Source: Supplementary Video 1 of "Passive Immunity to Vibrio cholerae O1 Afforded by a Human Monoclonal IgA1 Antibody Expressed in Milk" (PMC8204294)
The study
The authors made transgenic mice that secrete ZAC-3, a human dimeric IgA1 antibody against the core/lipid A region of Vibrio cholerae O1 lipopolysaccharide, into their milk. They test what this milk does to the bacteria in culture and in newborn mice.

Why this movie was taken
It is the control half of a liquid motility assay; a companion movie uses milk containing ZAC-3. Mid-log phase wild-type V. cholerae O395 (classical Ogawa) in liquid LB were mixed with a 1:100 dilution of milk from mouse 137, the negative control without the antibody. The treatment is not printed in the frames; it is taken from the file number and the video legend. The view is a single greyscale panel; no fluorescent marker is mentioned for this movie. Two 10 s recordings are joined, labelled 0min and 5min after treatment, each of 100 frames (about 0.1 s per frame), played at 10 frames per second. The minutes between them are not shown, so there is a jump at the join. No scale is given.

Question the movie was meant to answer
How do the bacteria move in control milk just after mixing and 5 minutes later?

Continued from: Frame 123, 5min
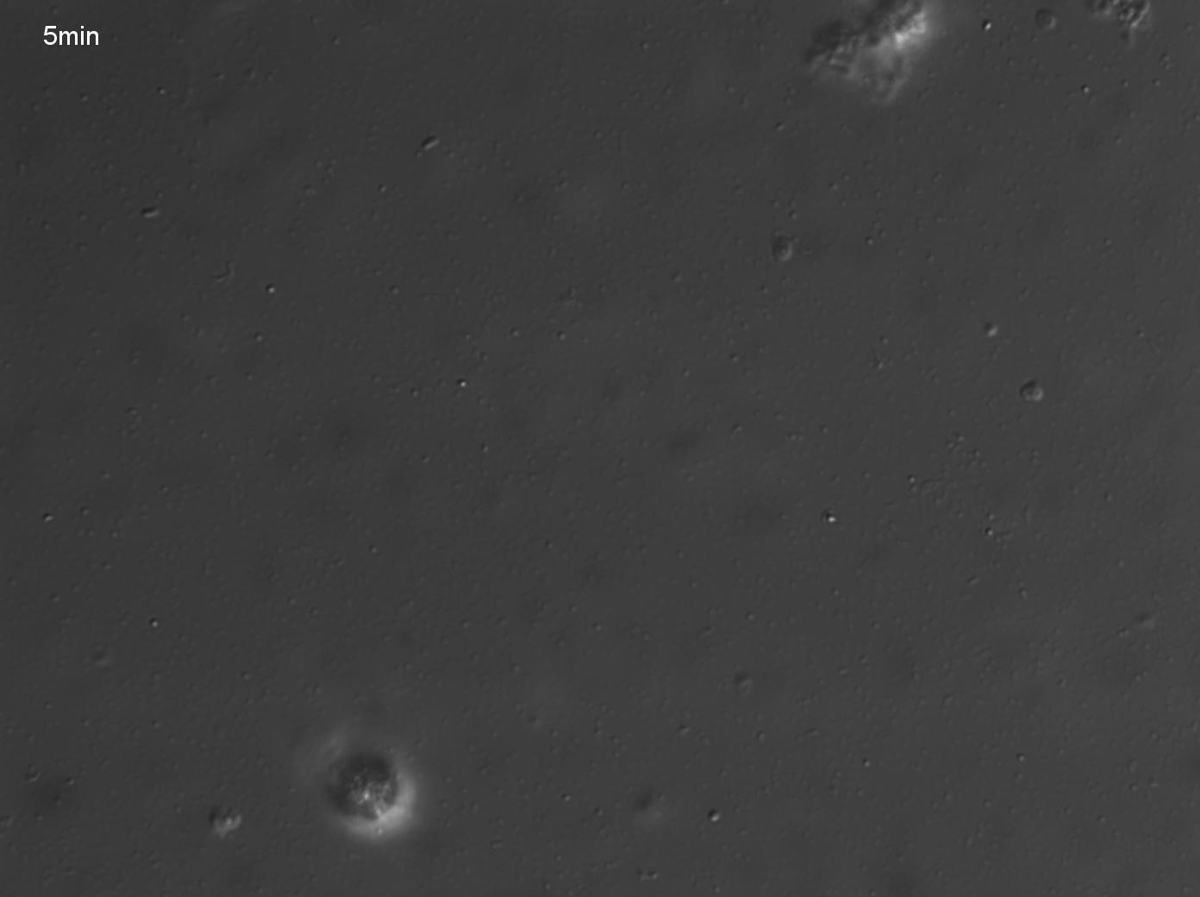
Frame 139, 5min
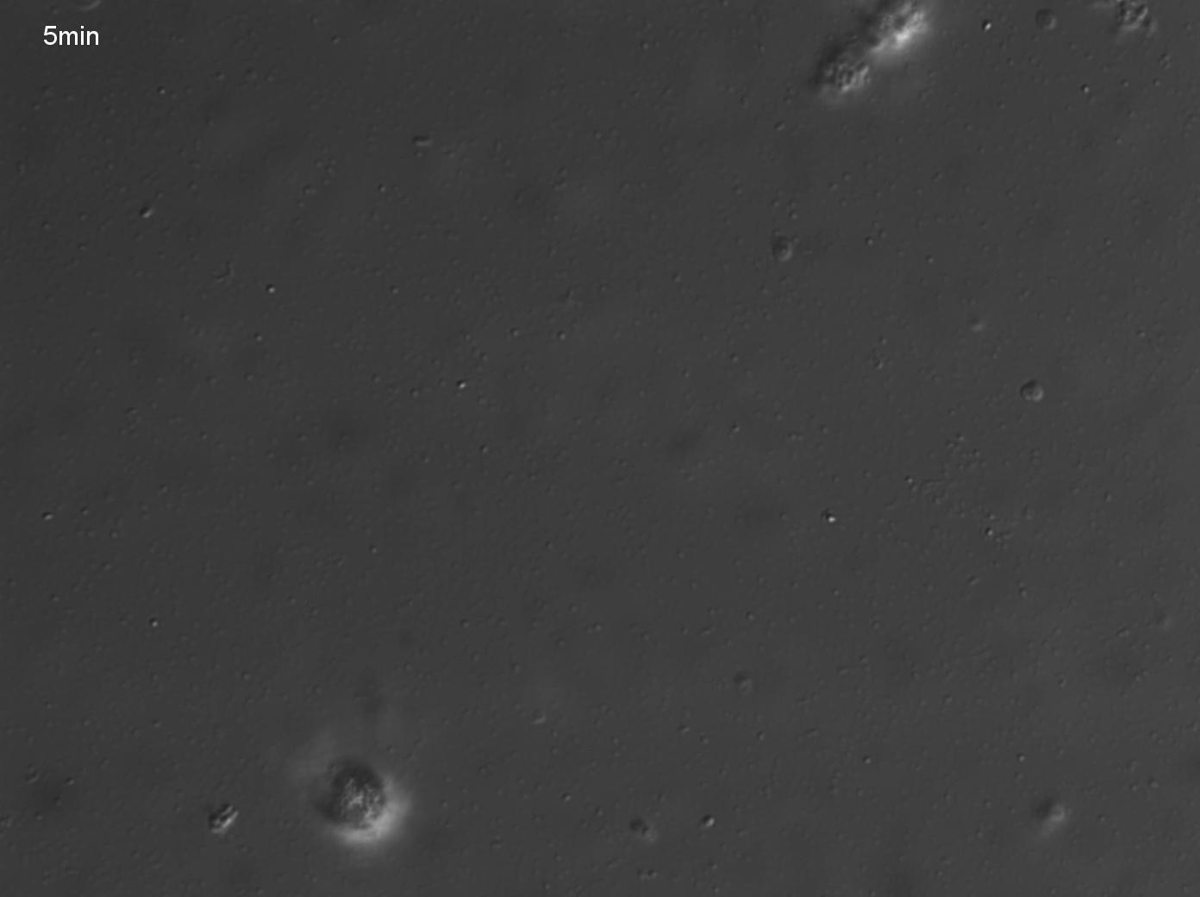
The clumped material keeps turning and flexing as coherent bodies, and at least one small cluster now travels on its own course. This cluster enters near the lower edge and moves inward by one to two of its own widths in about 0.4 s, while the large lower mass creeps the other way and a nearby free rod also shifts the opposite way. That weakens my last note's shared-flow explanation: flagella pushing a small clump could do this, though a local current remains possible.

The upper mass changes steadily from a broad, ragged flap to a narrow granular lobe while its bright end holds position. A flat aggregate turning edge-on about an anchored end would look like this, as would folding of a soft one. The lobed body beside the lower mass rotates with little net travel.

Some free rods tumble, one briefly appearing as a dot, probably end-on, but free swimming also continues. One streak runs down to a tumbling rod and another runs back along nearly the same line within about 0.3 s, as a cell reversing its flagellum would do, though two cells are possible. Another cell swims out of view at about ten lengths per second. No cell visibly leaves a clump.

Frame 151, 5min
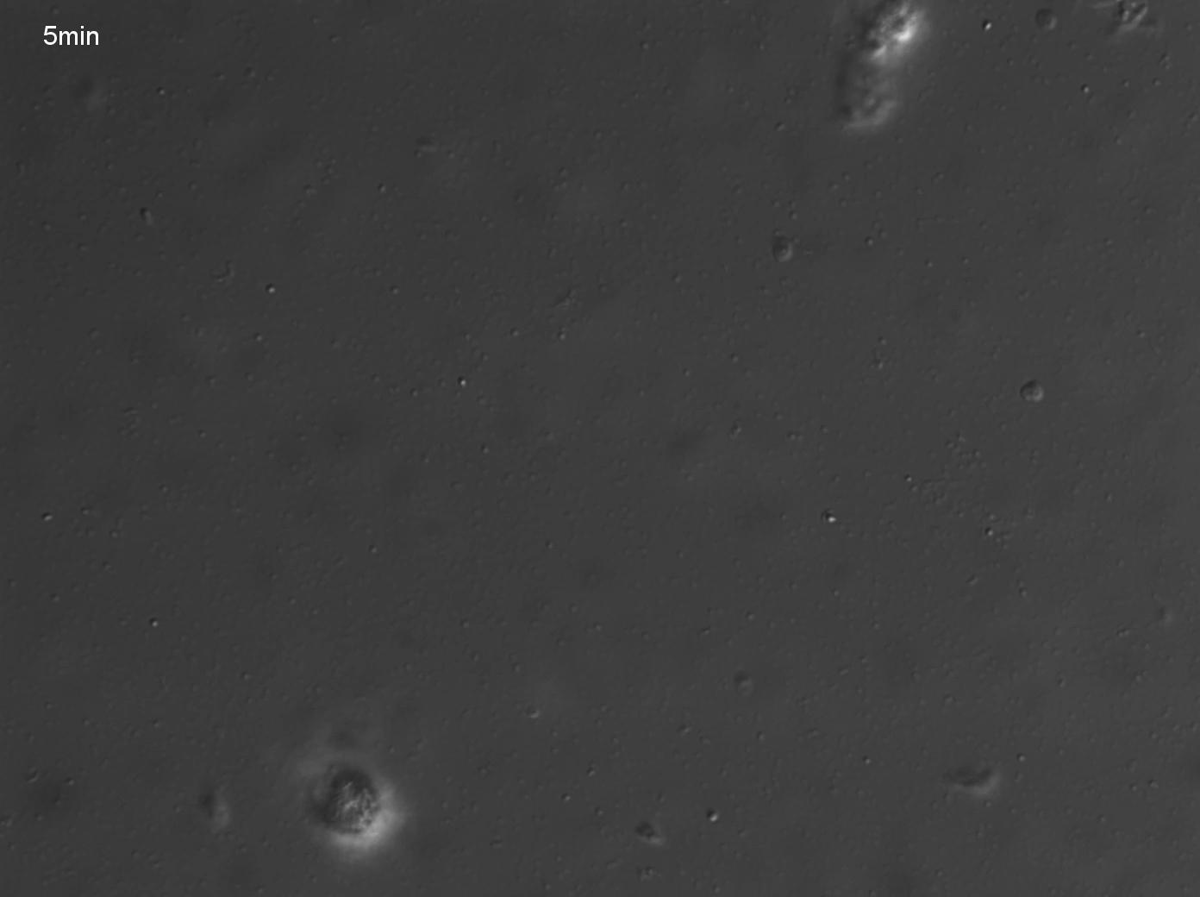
The clumps behave increasingly like bundles of bound vibrios pushed by flagella that are still turning. The small cluster travels about two of its widths toward the lower mass over roughly 1.2 s, changing from compact to elongated and curved as it turns. Two free bodies along its path shift slightly the other way, so shared flow does not explain its course, although a current at another depth could.

The upper mass pivots about its bright end: its narrow lobe swings mostly in the second half of the interval and reopens into a broad, curved rim. Because this partly reverses the earlier narrowing, a flat aggregate turning about an anchored end now seems likelier than one loosening or coming apart, as I suggested before.

The lower mass creeps slightly while its granules rearrange; some ridges are about as long as a free rod, suggestive of vibrios. The lobed body beside it and several free rods turn or blur out of focus. Meanwhile a free vibrio comes into focus a few lengths from the upper mass and swims straight out of view at about 20 lengths per second, so single cells near a clump can still run at full speed. I see no shedding.

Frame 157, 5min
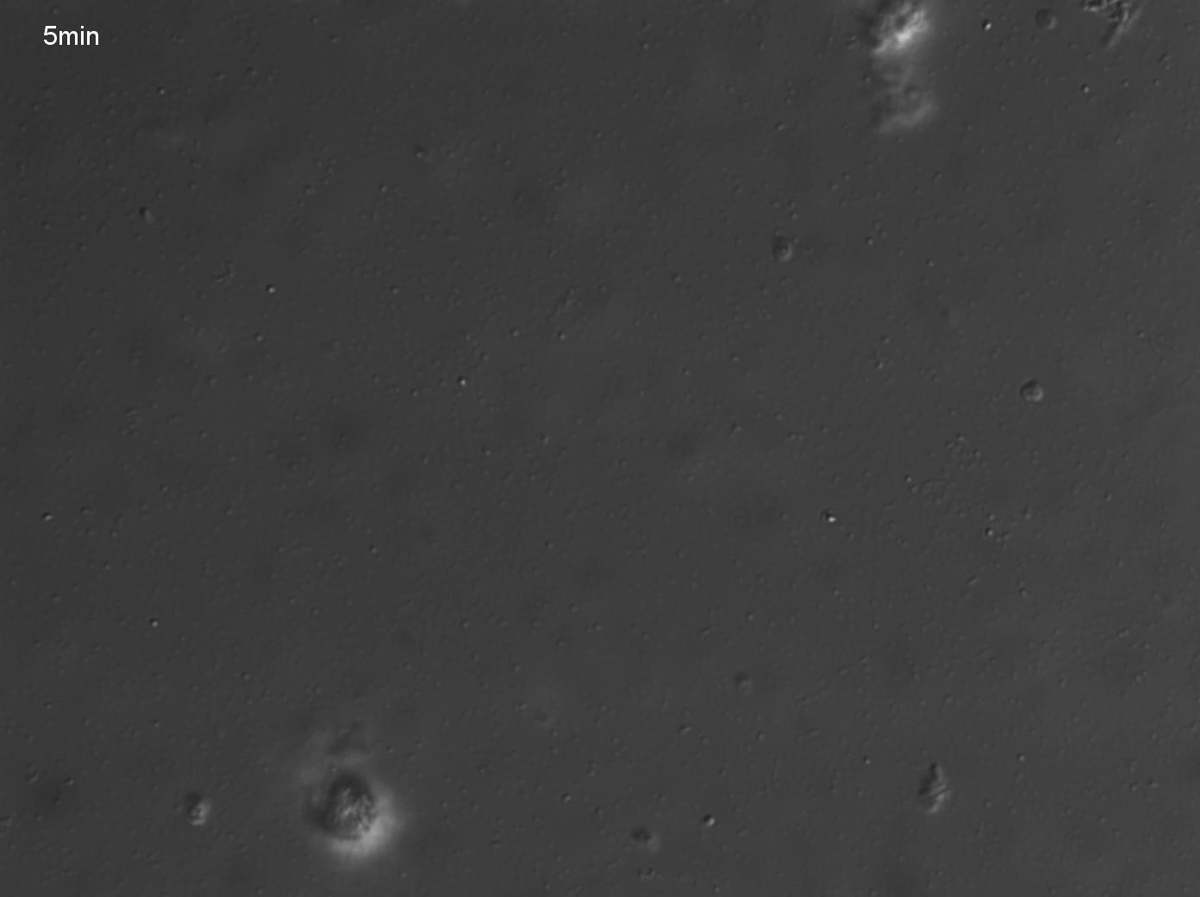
Flagella turning inside the small clumps are probably still driving them, because the travelling cluster turns faster than Brownian rotation should allow for something several cells across. It moves about one of its lengths toward the lower mass over 0.6 s and, midway, swings from lying crosswise to its path to a nearly perpendicular pose within about 0.2 to 0.3 s, revealing a knobbly outline like several joined cells. The lobed body beside the lower mass also tumbles out of focus and back, staying whole. On the far side of the field a second, blurred cluster has entered and travels roughly four rod lengths in the same 0.6 s, so this mobility is not peculiar to one clump.

The cluster at the upper edge moves inward the same way, showing ridges the shape of rods, and nearby free rods shift slightly in that direction. Shared flow may therefore contribute more to the small cluster's travel than I allowed last time, though the cluster goes much farther than the rods.

The upper mass's free lobe swings across beneath its bright, nearly stationary end, again fitting a pivot. The lower mass creeps while largely keeping its granule pattern, so it moves as one body. No cell visibly detaches, and no fast swimmer appears.

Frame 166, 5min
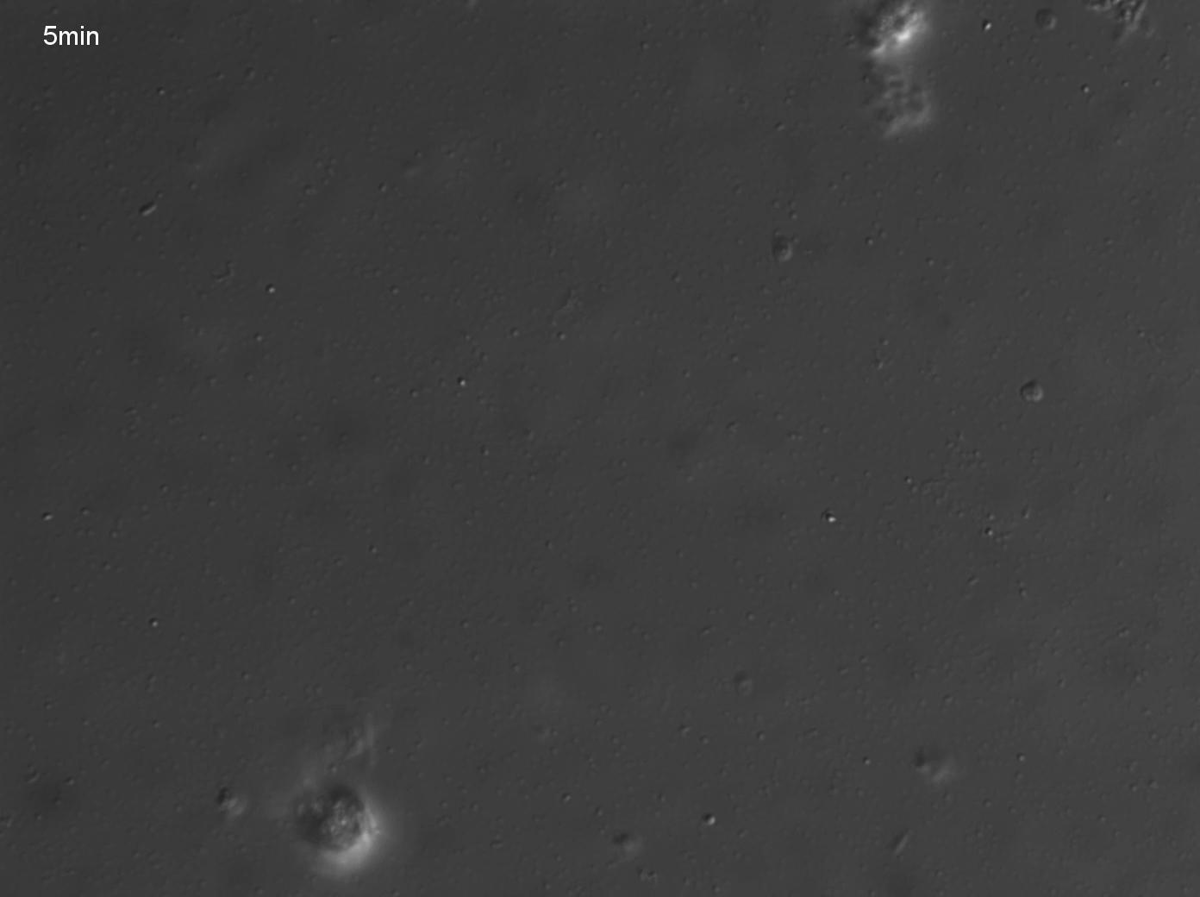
A free vibrio swims close past the small travelling cluster and gets away, so contact distance alone does not trap a cell. It approaches at more than 20 rod lengths per second, curves along the cluster's rim, and ends the interval as a compact rod just beyond it. As it passes, the cluster swings from upright to broad in about 0.1 s and backs up slightly, ending within half a length of where it began; a push from the swimmer or unequal pushes from its own joined cells could do this.

The lower mass now looks most like a three-dimensional bundle of bound vibrios. In under a second, a blurred lobe on its upper side swings into focus, briefly shows slender, slightly curved ridges about the size of free rods, then blurs again without separating. The main body's granules also change pattern as it creeps, so it is not one stiff body throughout. Flagella of trapped cells could be flexing it, though rolling through focus may add to the change. The lobed body fades from focus and returns nearer the lower mass while that mass creeps toward it, so one uniform current does not explain both.

The upper mass keeps its bright end in place as its lobe sharpens into granules.

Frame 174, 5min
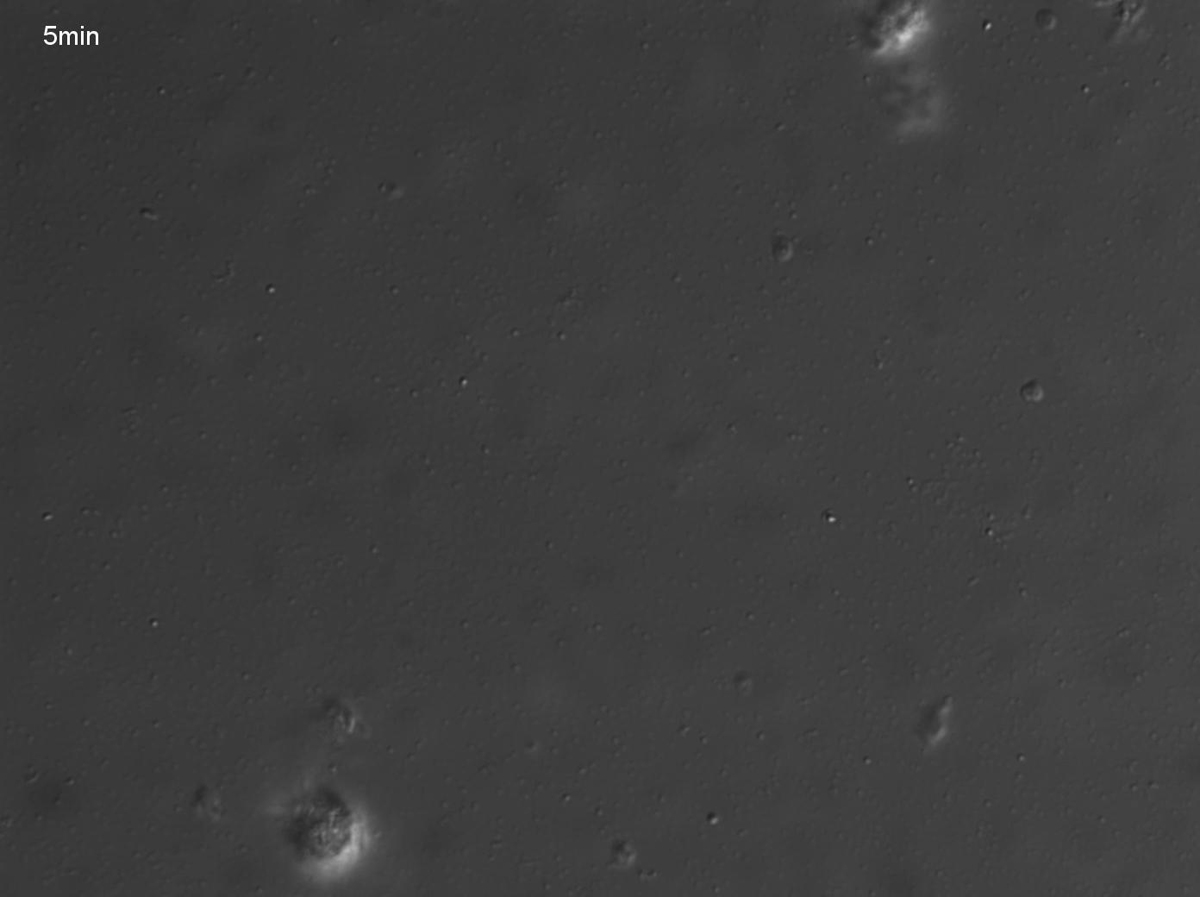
The lower mass may be shedding, or extending on a tether, a small bundle of vibrios, which would mean its bonds do not hold all its parts equally tightly. Within about 0.8 s, the lobe on its upper side comes into focus as a compact, ridged cluster and moves away while the mass creeps in the opposite direction, so the gap widens by roughly half. I said earlier that this lobe did not separate, but it may now be doing so. A faint granular bridge appears between them, though it includes a stationary speck, so neither attachment nor release is certain.

The small travelling cluster changes course: it heads inward from the lower edge, nearly at right angles to its earlier run toward the lower mass, covering a little under one of its lengths and turning upright, while the lobed body moves away sideways and blurs. These divergent paths fit flagella pushing separate bundles, although currents at different depths could contribute. The free rod that had passed the travelling cluster stretches back into a streak and swims out of view within about 0.2 s, so it was neither captured nor stopped by the encounter. The upper mass keeps its bright end anchored as its lobe loses focus.

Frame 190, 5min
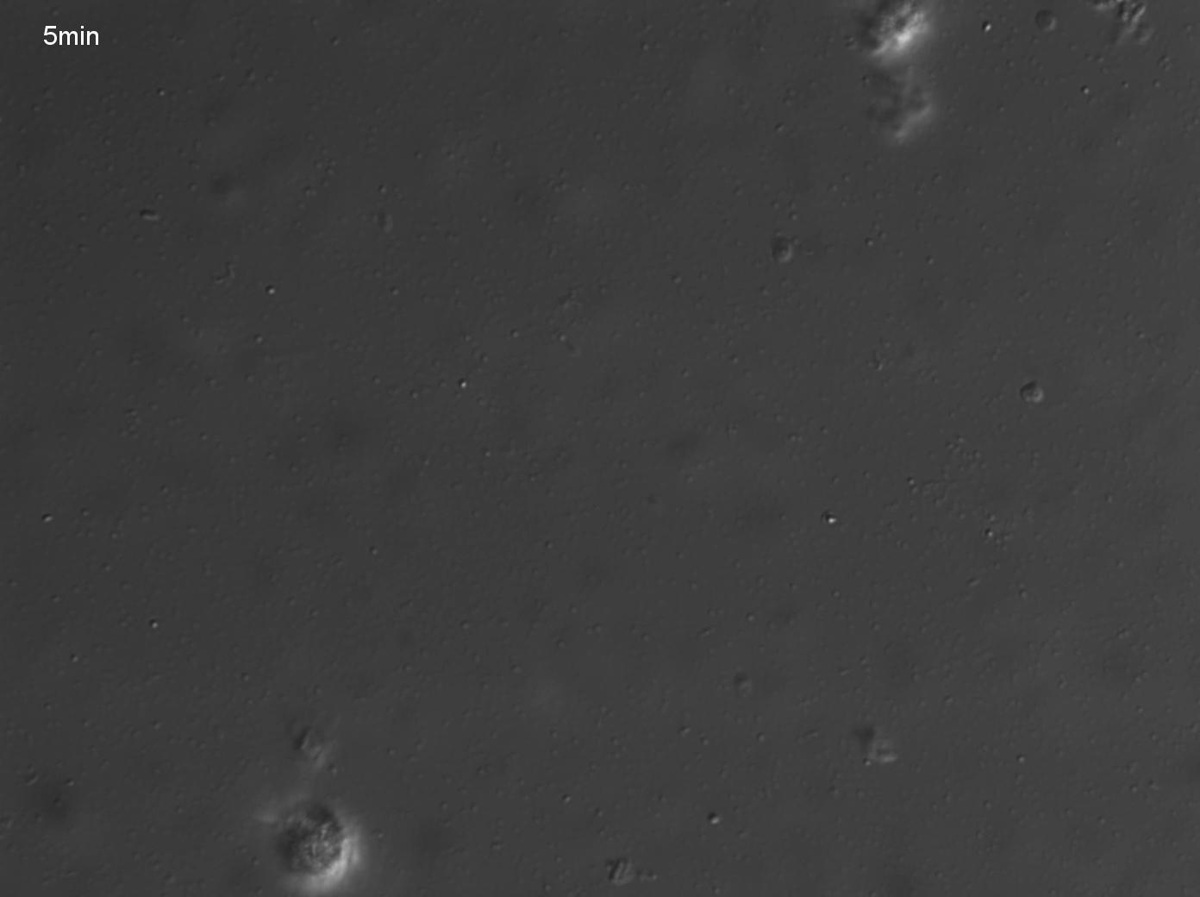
The small bundle beside the lower mass has not escaped, so I was premature last time in suggesting it was being shed. Over roughly 1.5 s, the gap holds and then narrows by about 15%, mostly late, as the bundle falls back toward the mass. A thin tether of bound cells could do this, but a shared drift probably contributes: the lower mass, another cluster, and at least one free rod also shift toward the lower edge.

Drift alone does not explain the bundle's reshaping. It flattens, broadens into several slender ridges about the size of free rods, then compacts. This is the clearest evidence yet that it is made of joined vibrios, perhaps turned by their flagella. The travelling cluster also tumbles from upright to crosswise, blurs and resharpens while advancing a little over one of its lengths. The lobed body moves outward and leaves focus, while the upper mass's lobe sharpens beneath its anchored end.

Free swimming has not ceased. One vibrio crosses the side of the field near the edge cluster on a nearly straight run of about half a second, at roughly 20 rod lengths per second, and a second enters at the end of the interval.

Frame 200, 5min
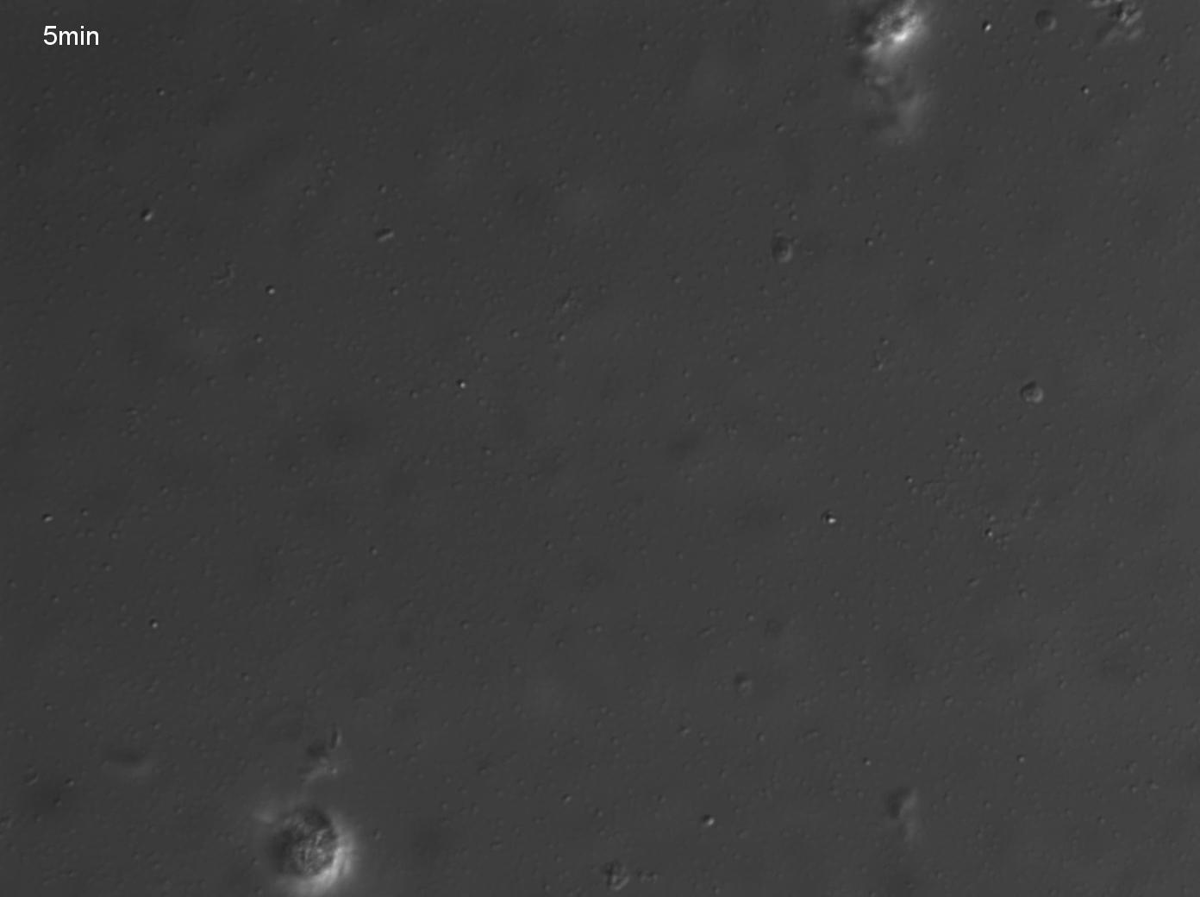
Flagella in the small bundles are probably still turning, so these vibrios look trapped together rather than switched off. The travelling cluster, far to one side of the lower mass, moves about one and a half of its lengths toward the lower edge in roughly 0.9 s. It flips from crosswise to a knobbly ring and then upright and blurred. The lower mass, the edge cluster and a small free body shift only slightly, and partly the opposite way, so the drift I invoked last time does not explain this run, although local currents could.

The bundle beside the lower mass stays close and reopens, with one slender, rod-sized ridge now projecting from it, probably a vibrio. A blurred body, possibly the lobed one, moves back toward that mass. The upper mass's lobe blurs below its anchored end.

Most visible free rods merely reorient, but one vibrio swims straight out of view at about three rod lengths per 0.1 s and a fainter one streaks by later. Control milk has thus left some free cells fully motile. What holds the clumps together is not shown; milk solids and ordinary mouse antibodies are candidates.

